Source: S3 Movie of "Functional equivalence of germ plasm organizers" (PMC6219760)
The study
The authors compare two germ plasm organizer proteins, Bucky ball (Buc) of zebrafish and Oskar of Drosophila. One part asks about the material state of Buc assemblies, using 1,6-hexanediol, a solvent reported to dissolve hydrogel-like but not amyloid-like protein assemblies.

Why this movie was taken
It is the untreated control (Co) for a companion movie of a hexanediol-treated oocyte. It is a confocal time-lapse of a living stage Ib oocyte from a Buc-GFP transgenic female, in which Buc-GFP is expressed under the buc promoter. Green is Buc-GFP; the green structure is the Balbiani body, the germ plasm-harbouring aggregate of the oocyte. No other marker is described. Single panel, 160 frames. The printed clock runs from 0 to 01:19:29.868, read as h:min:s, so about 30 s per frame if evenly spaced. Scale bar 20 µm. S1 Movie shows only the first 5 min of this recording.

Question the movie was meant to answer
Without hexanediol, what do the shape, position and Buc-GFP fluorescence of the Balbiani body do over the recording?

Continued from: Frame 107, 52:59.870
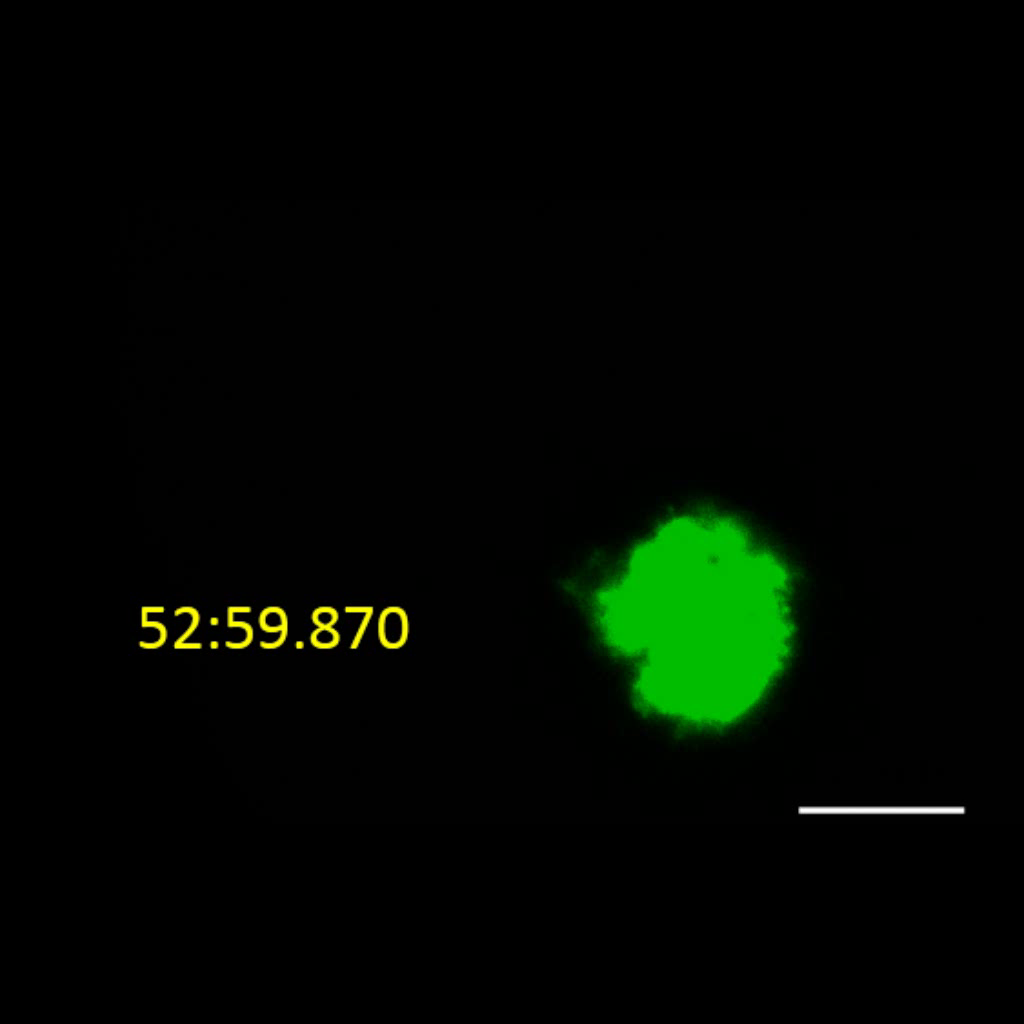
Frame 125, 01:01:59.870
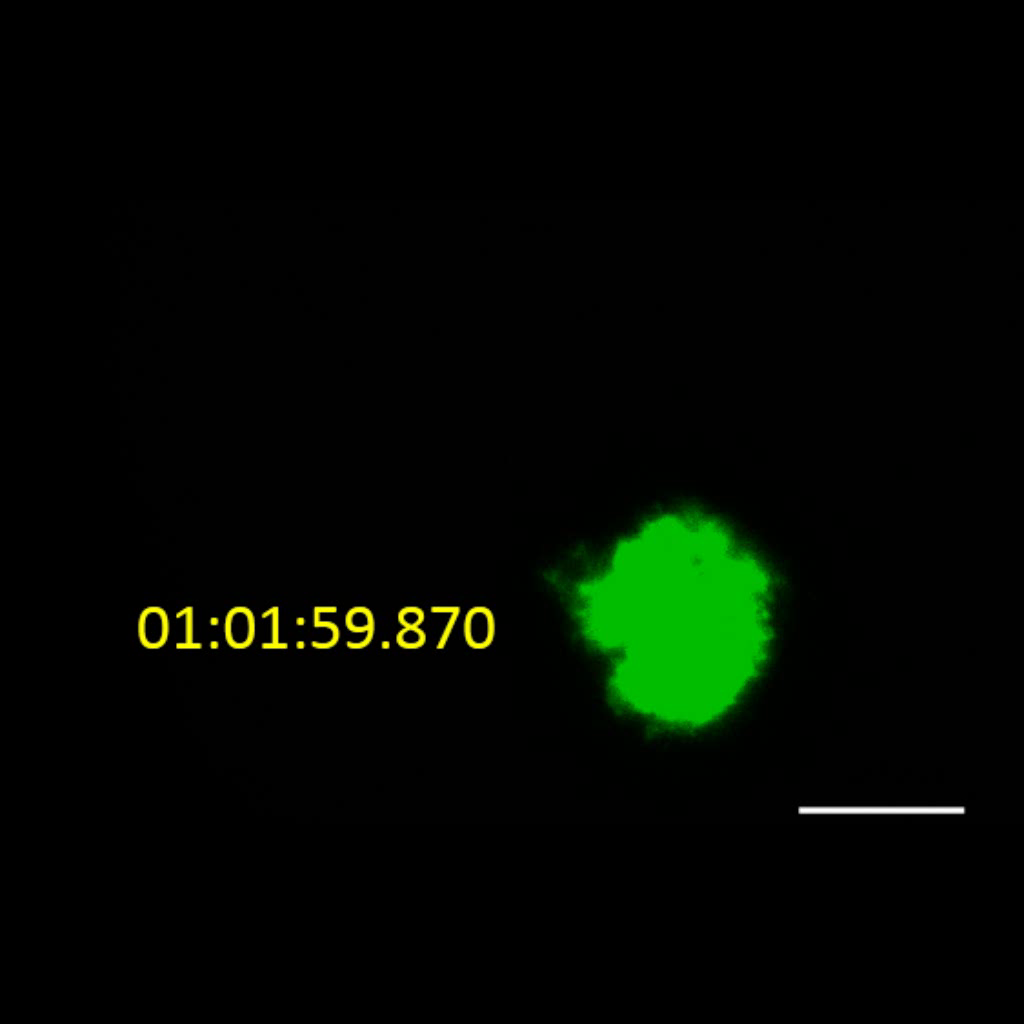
The Balbiani body drifts gently and stays one cohesive Buc assembly, so an hour without hexanediol has produced no sign of dissolution or rounding. It moves about 2.5 µm sideways, roughly half of that in the first 90 seconds. It also slips about half a micron along the other axis and largely returns, and it gradually turns by about 4°, as a loosely held oocyte would make it do. The notch stays open, and the Buc-GFP wisp travels with the side lobe, supporting its attachment to the body or to the same cytoplasm.

The margin opposite the notch becomes grainier, with more small Buc-poor gaps, and recedes by about half a micron relative to the side lobe. The remaining visible interior spot fades, while a fainter one appears beside it. This fits slight tilt or focus change exposing other organelles or gaps. Mild bleaching could unmask gaps too, and minor local Buc loss at the edge is not excluded. The slow turn may account for the spot's half-micron shift relative to the notch, so it does not establish internal flow. No fragment detaches, and no cytoplasmic brightening suggests Buc release.

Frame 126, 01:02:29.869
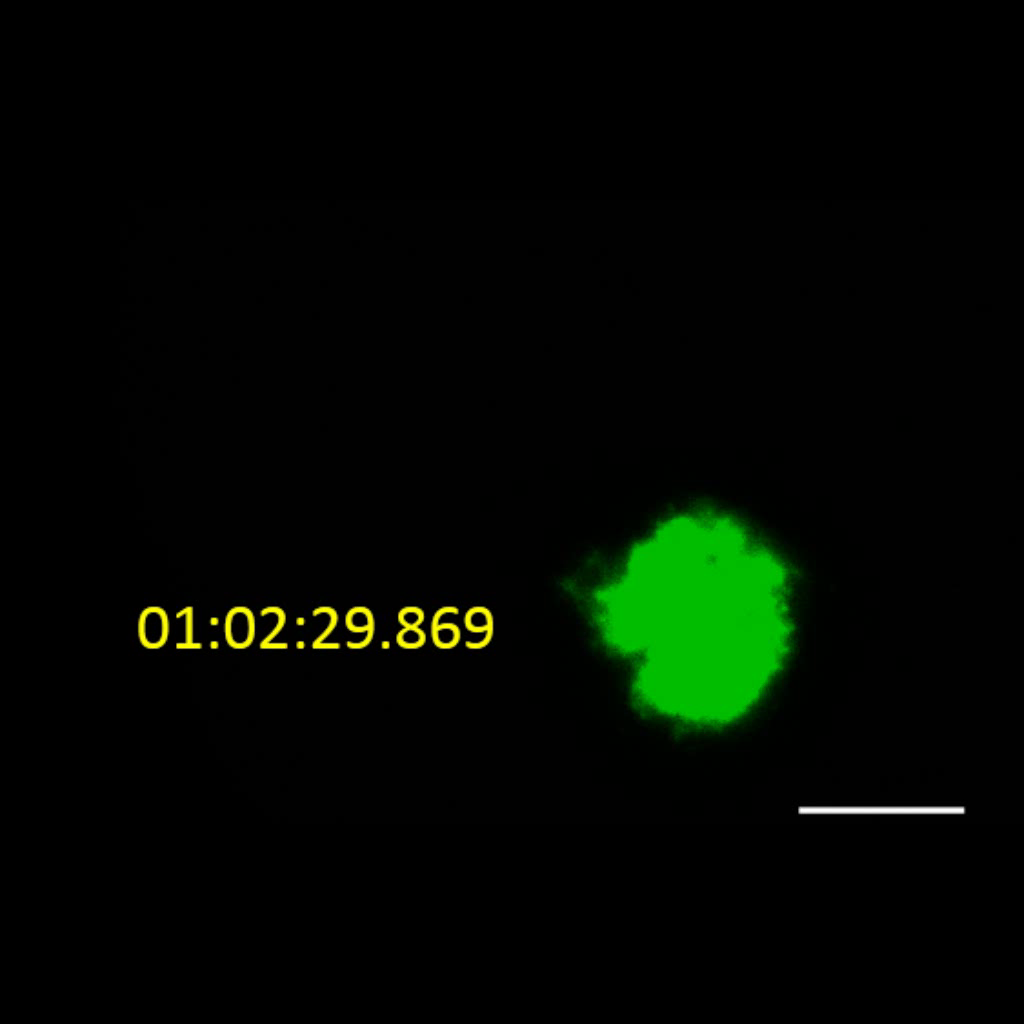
The Balbiani body moves and turns as one rigid piece in a single 30-second step, smaller than the earlier roll and opposite to it in sense. Its centre shifts a little over 2 µm sideways, while the lobe below the notch travels about 1 µm farther than the top of the body. The side lobe dips slightly as the opposite margin rises. That graded pattern fits a turn of roughly 3 to 4° without shear, about enough to undo the gradual turn of the previous nine minutes. The notch and the remaining Buc-poor spot stay about 13.5 µm apart while the line between them rotates by a similar angle.

The oocyte probably slipped or rolled again, since stage drift alone would not rotate the body; turning inside the cytoplasm is less likely but cannot be excluded over so small an angle.

The notch and grainy margin survive, and the Buc-GFP wisp travels along, so the Buc assembly again behaves as a coherent, solid-like or very slow material, with no visible release.

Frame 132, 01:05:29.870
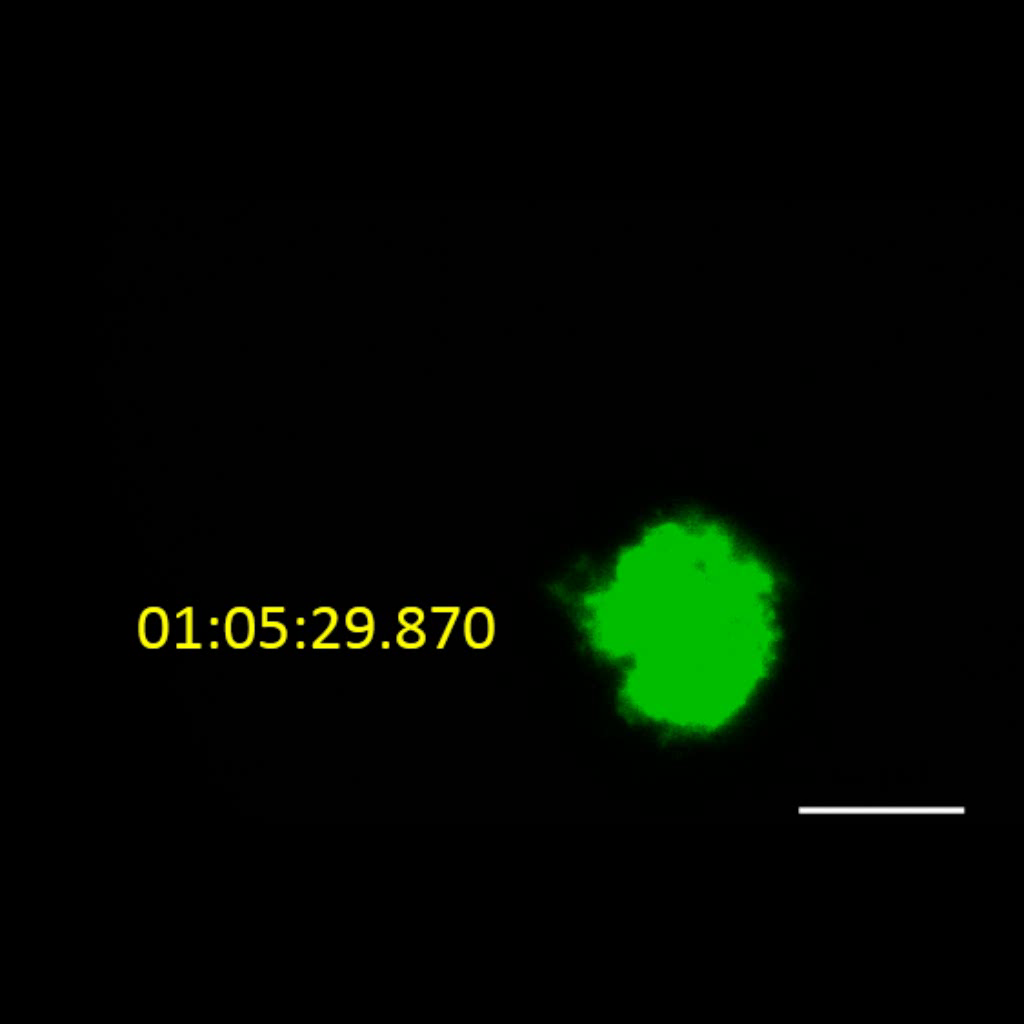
The Balbiani body settles back into gentle drift after its small turn, and its Buc assembly keeps the same form. Over three minutes it moves a little under 2 µm, mainly toward its side lobe. It shifts about half a micron that way in the first 30 seconds, partly slips back over the next minute, then drifts steadily for the last 90 seconds. The Buc-poor spot and the notch stay about 14 µm apart with no clear change in bearing, so the turn has neither continued nor reversed. An oocyte settling loosely in its medium, or stage drift, explains this hesitant motion better than directed transport of the body.

The notch stays open, and the Buc-GFP wisp travels with the side lobe. Very faint Buc-poor flecks inside the grainy margin come and go between frames, probably because the signal there sits just at the clipping level, so they do not show Buc loss. No fragment leaves the body and the cytoplasm does not brighten.

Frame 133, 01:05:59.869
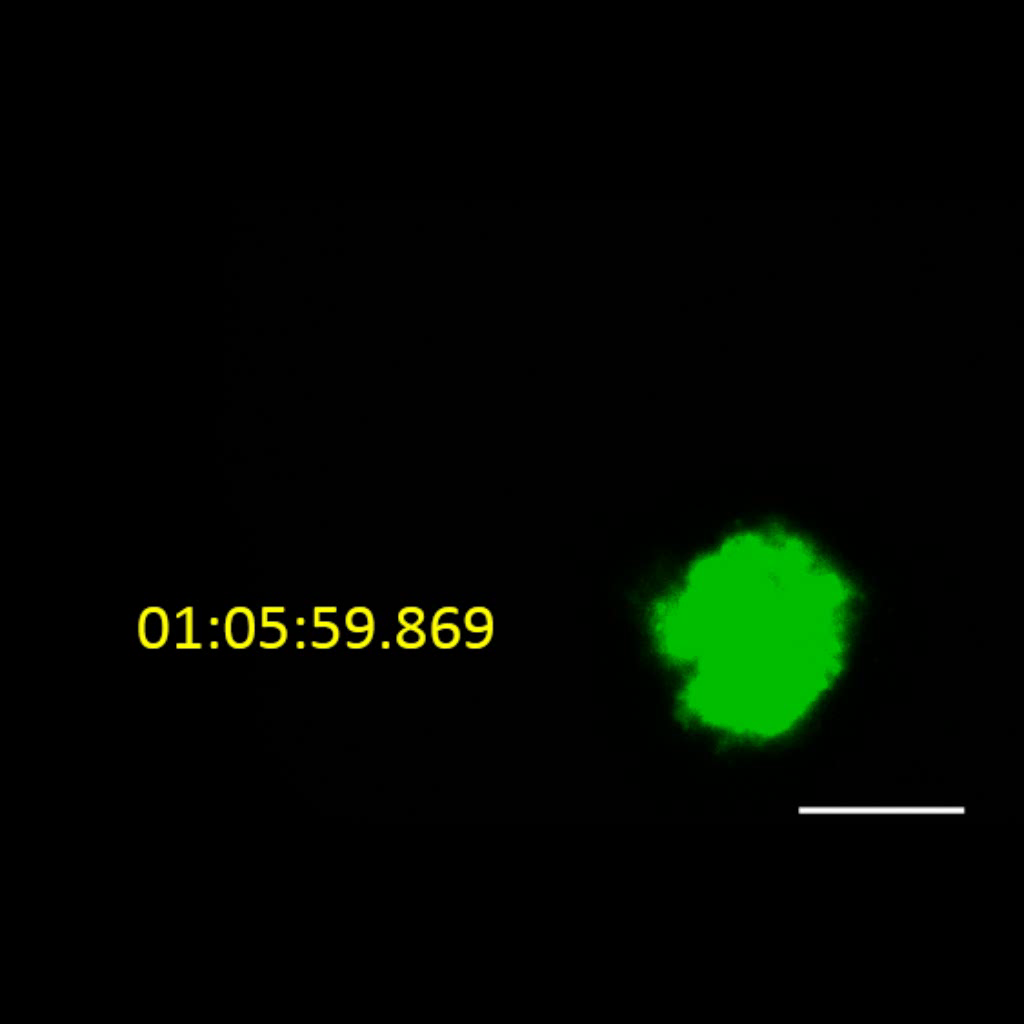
The Balbiani body again jumps and turns as one piece, now covering about 8 µm, away from its side lobe, in a single 30-second step. The top of the body travels 1 to 2 µm farther than the lobe below the notch, and the side lobe rises relative to the opposite margin. The line from notch to Buc-poor spot turns by roughly 6° but keeps its length of about 14 µm, so the Buc assembly rotates without detectable shear.

This turn is opposite in sense to the small one three and a half minutes ago and somewhat larger. Such an abrupt, reversed motion fits an oocyte slipping or being nudged better than transport within it.

The Buc-GFP wisp nearly disappears, the side lobe's rim dims and the spot loses contrast. All three changing with the jump suggests tilt or focus change rather than Buc loss; the wisp is probably thin and easily leaves the optical section. The notch stays open, and no Buc-GFP fragments or cytoplasmic brightening appear.

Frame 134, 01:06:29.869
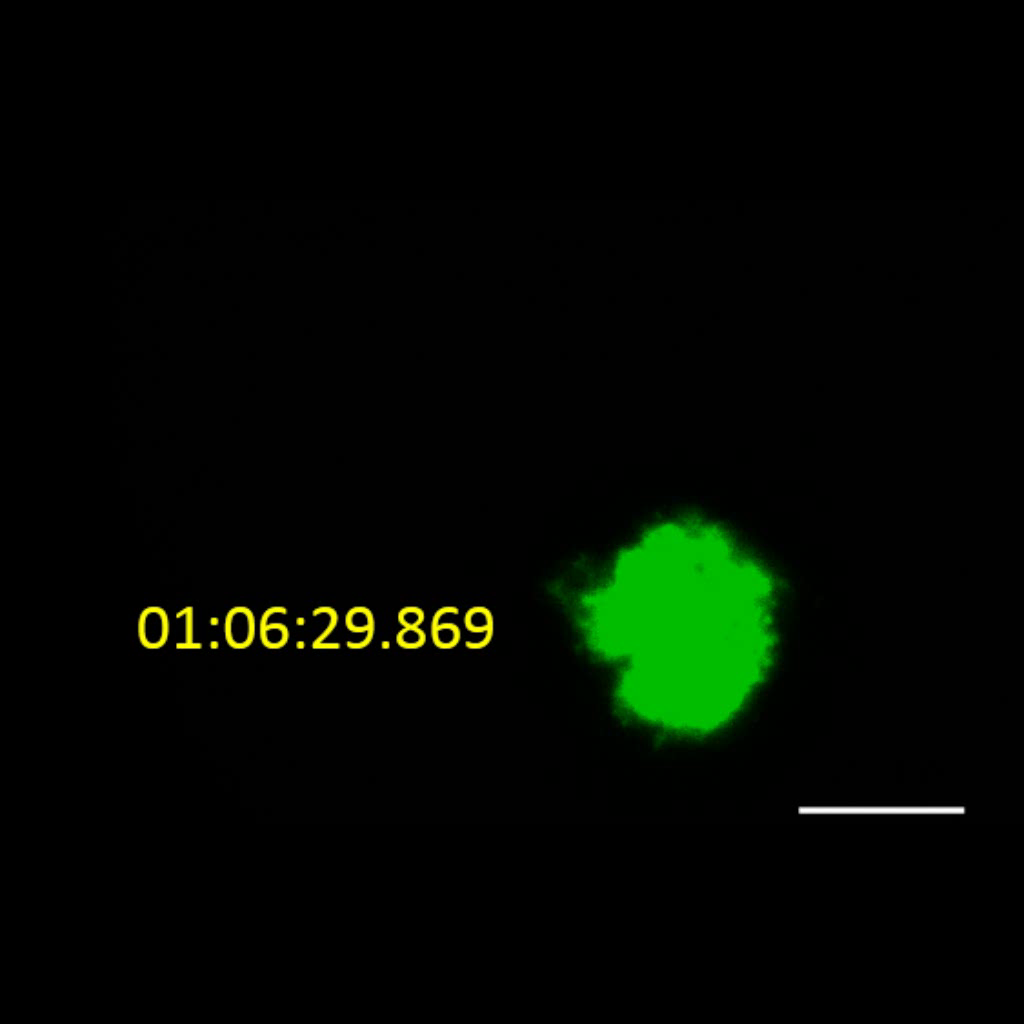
The Balbiani body swings back as one piece, undoing its last jump. It travels about 9 µm toward its side lobe in 30 seconds. The top of the body moves 1 to 2 µm farther than the lobe below the notch, and the notch-to-spot line turns back by about 6° while staying close to 14 µm long. The Buc assembly has thus been displaced and turned both ways within a minute without detectable shear, as expected of a solid-like or very slowly relaxing material.

The Buc-GFP wisp reappears beyond the side lobe, the Buc-poor spot regains contrast and the opposite margin looks grainy again. Their return with the original orientation strengthens the case that the previous fading was tilt or focus change: Buc had left the optical section, not the body. The out-and-back motion suggests that the oocyte was nudged or rocked rather than the body being transported inside it. The notch stays open, with no fragments or cytoplasmic brightening.

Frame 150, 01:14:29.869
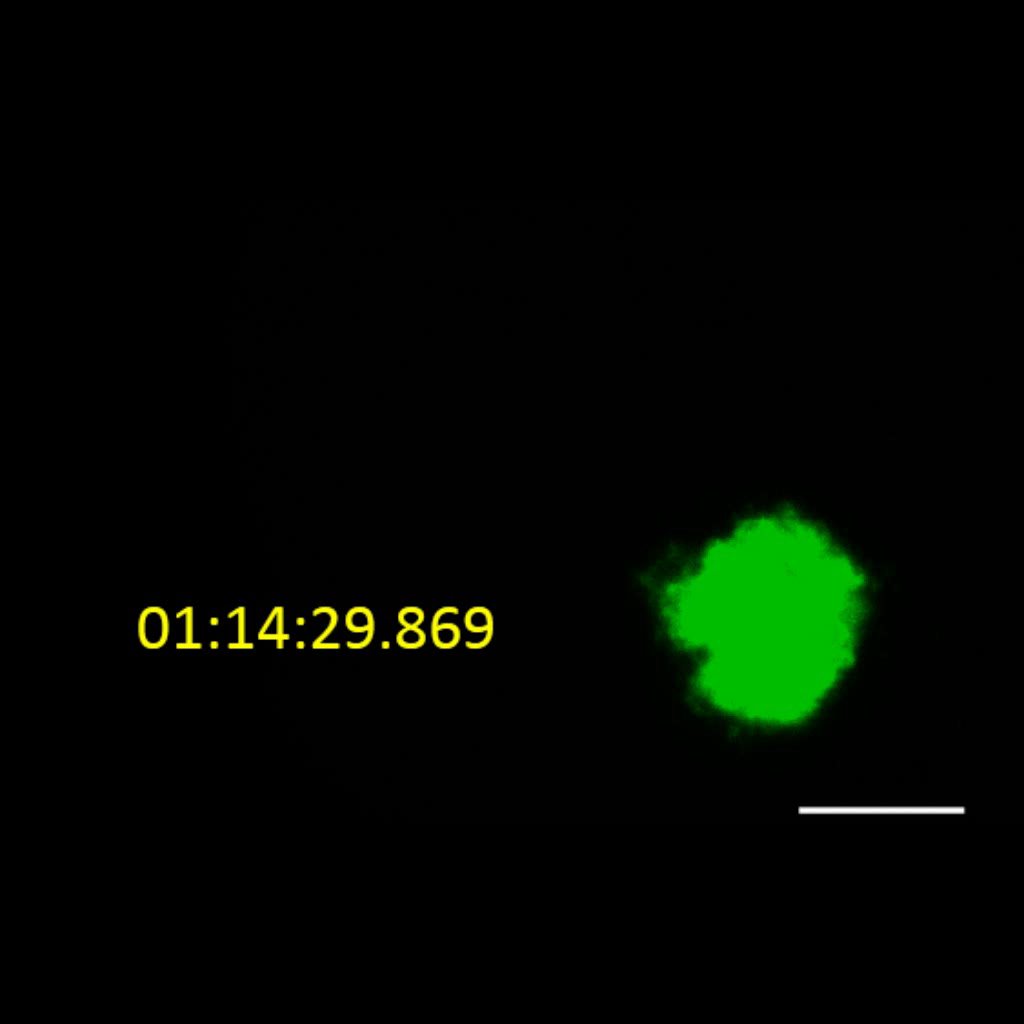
The Balbiani body drifts gently for about six and a half minutes, then begins jumping again as one piece. It first creeps about 1.3 µm toward its side lobe until about 01:12 and returns by 01:13, slowly turning 4 to 5°. It then steps nearly 3 µm toward its side lobe, swings back about 6 µm away from both side lobe and top, and leaps 10 µm farther from its side lobe in the last 30 seconds, the largest single step so far. Over these three steps it turns about 8° in the opposite sense to the slow turn. The faint outer edge shifts and turns much as the body does, so the oocyte is probably rolling and slipping rather than transporting the body.

During the quiet phase the Buc-poor spot weakens, shifts about half a micron relative to the margin and gains a faint neighbour. The slow turn with tilt or focus drift could explain this; small internal rearrangement is possible. At 01:14 the outline is briefly about 1 µm narrower and then recovers, probably from tilt or motion during the scan. The last jump again dims the Buc-GFP wisp and smooths the grainy margin, as tilt would.

The Buc assembly keeps its notch and lobes, with no fragments or visible cytoplasmic release.

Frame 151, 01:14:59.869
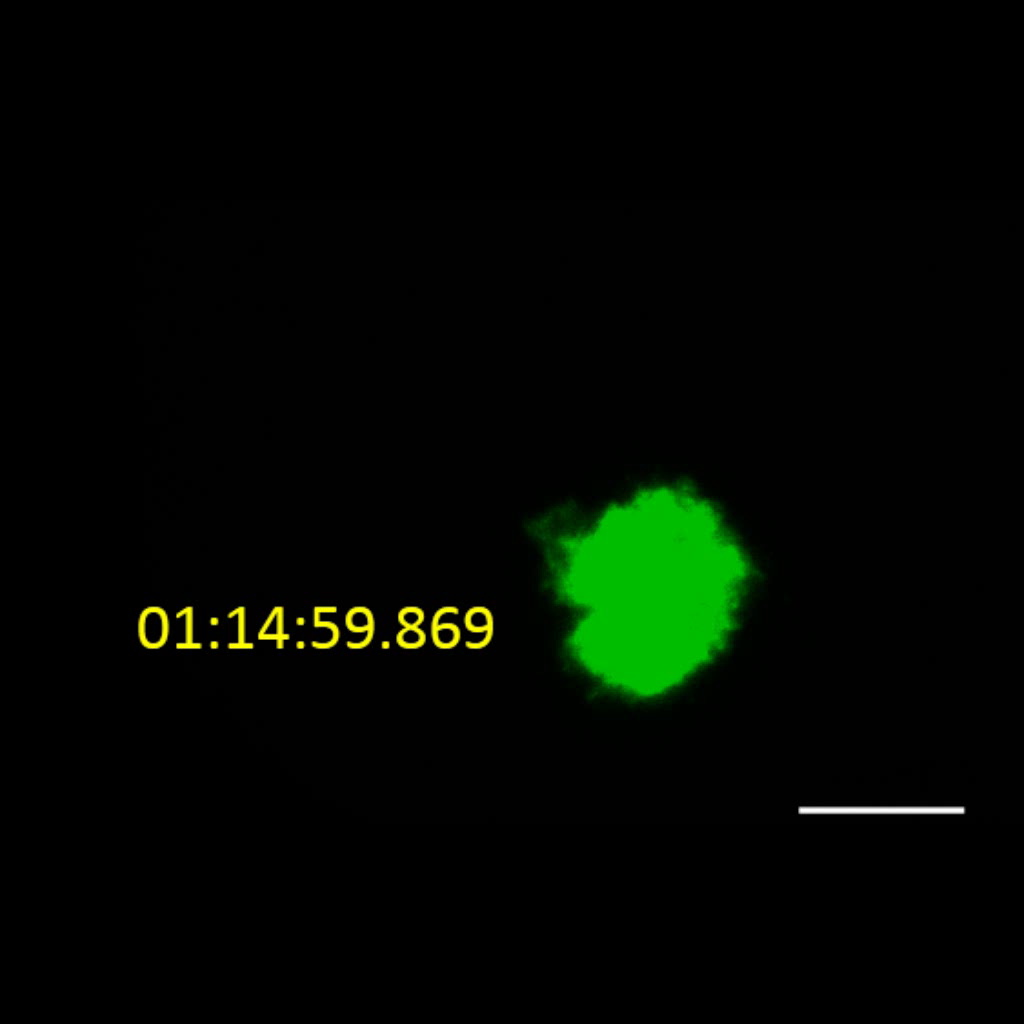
The Balbiani body makes its largest single-step move so far and stays one coherent Buc assembly. It is displaced nearly 15 µm toward its side lobe within 30 seconds, more than half its own width. The lobe below the notch travels 2 to 3 µm farther than the top, and the side lobe rises relative to the opposite margin. The whole outline turns by roughly 10°, and the notch-to-spot line stays about 14 µm long, so the assembly again shows no detectable shear.

The travel reverses the last jump, but the turn continues in the same sense. This is not simple rocking between two positions; a loosely held oocyte slipping and rolling is more likely, and the faint outer edge moves back with the body.

The Buc-GFP wisp brightens and the opposite margin becomes grainy again without the in-plane turn reversing. Their visibility therefore probably depends on focus or out-of-plane tilt, not lasting Buc gain or loss. No fragments separate, and the cytoplasm stays dark.

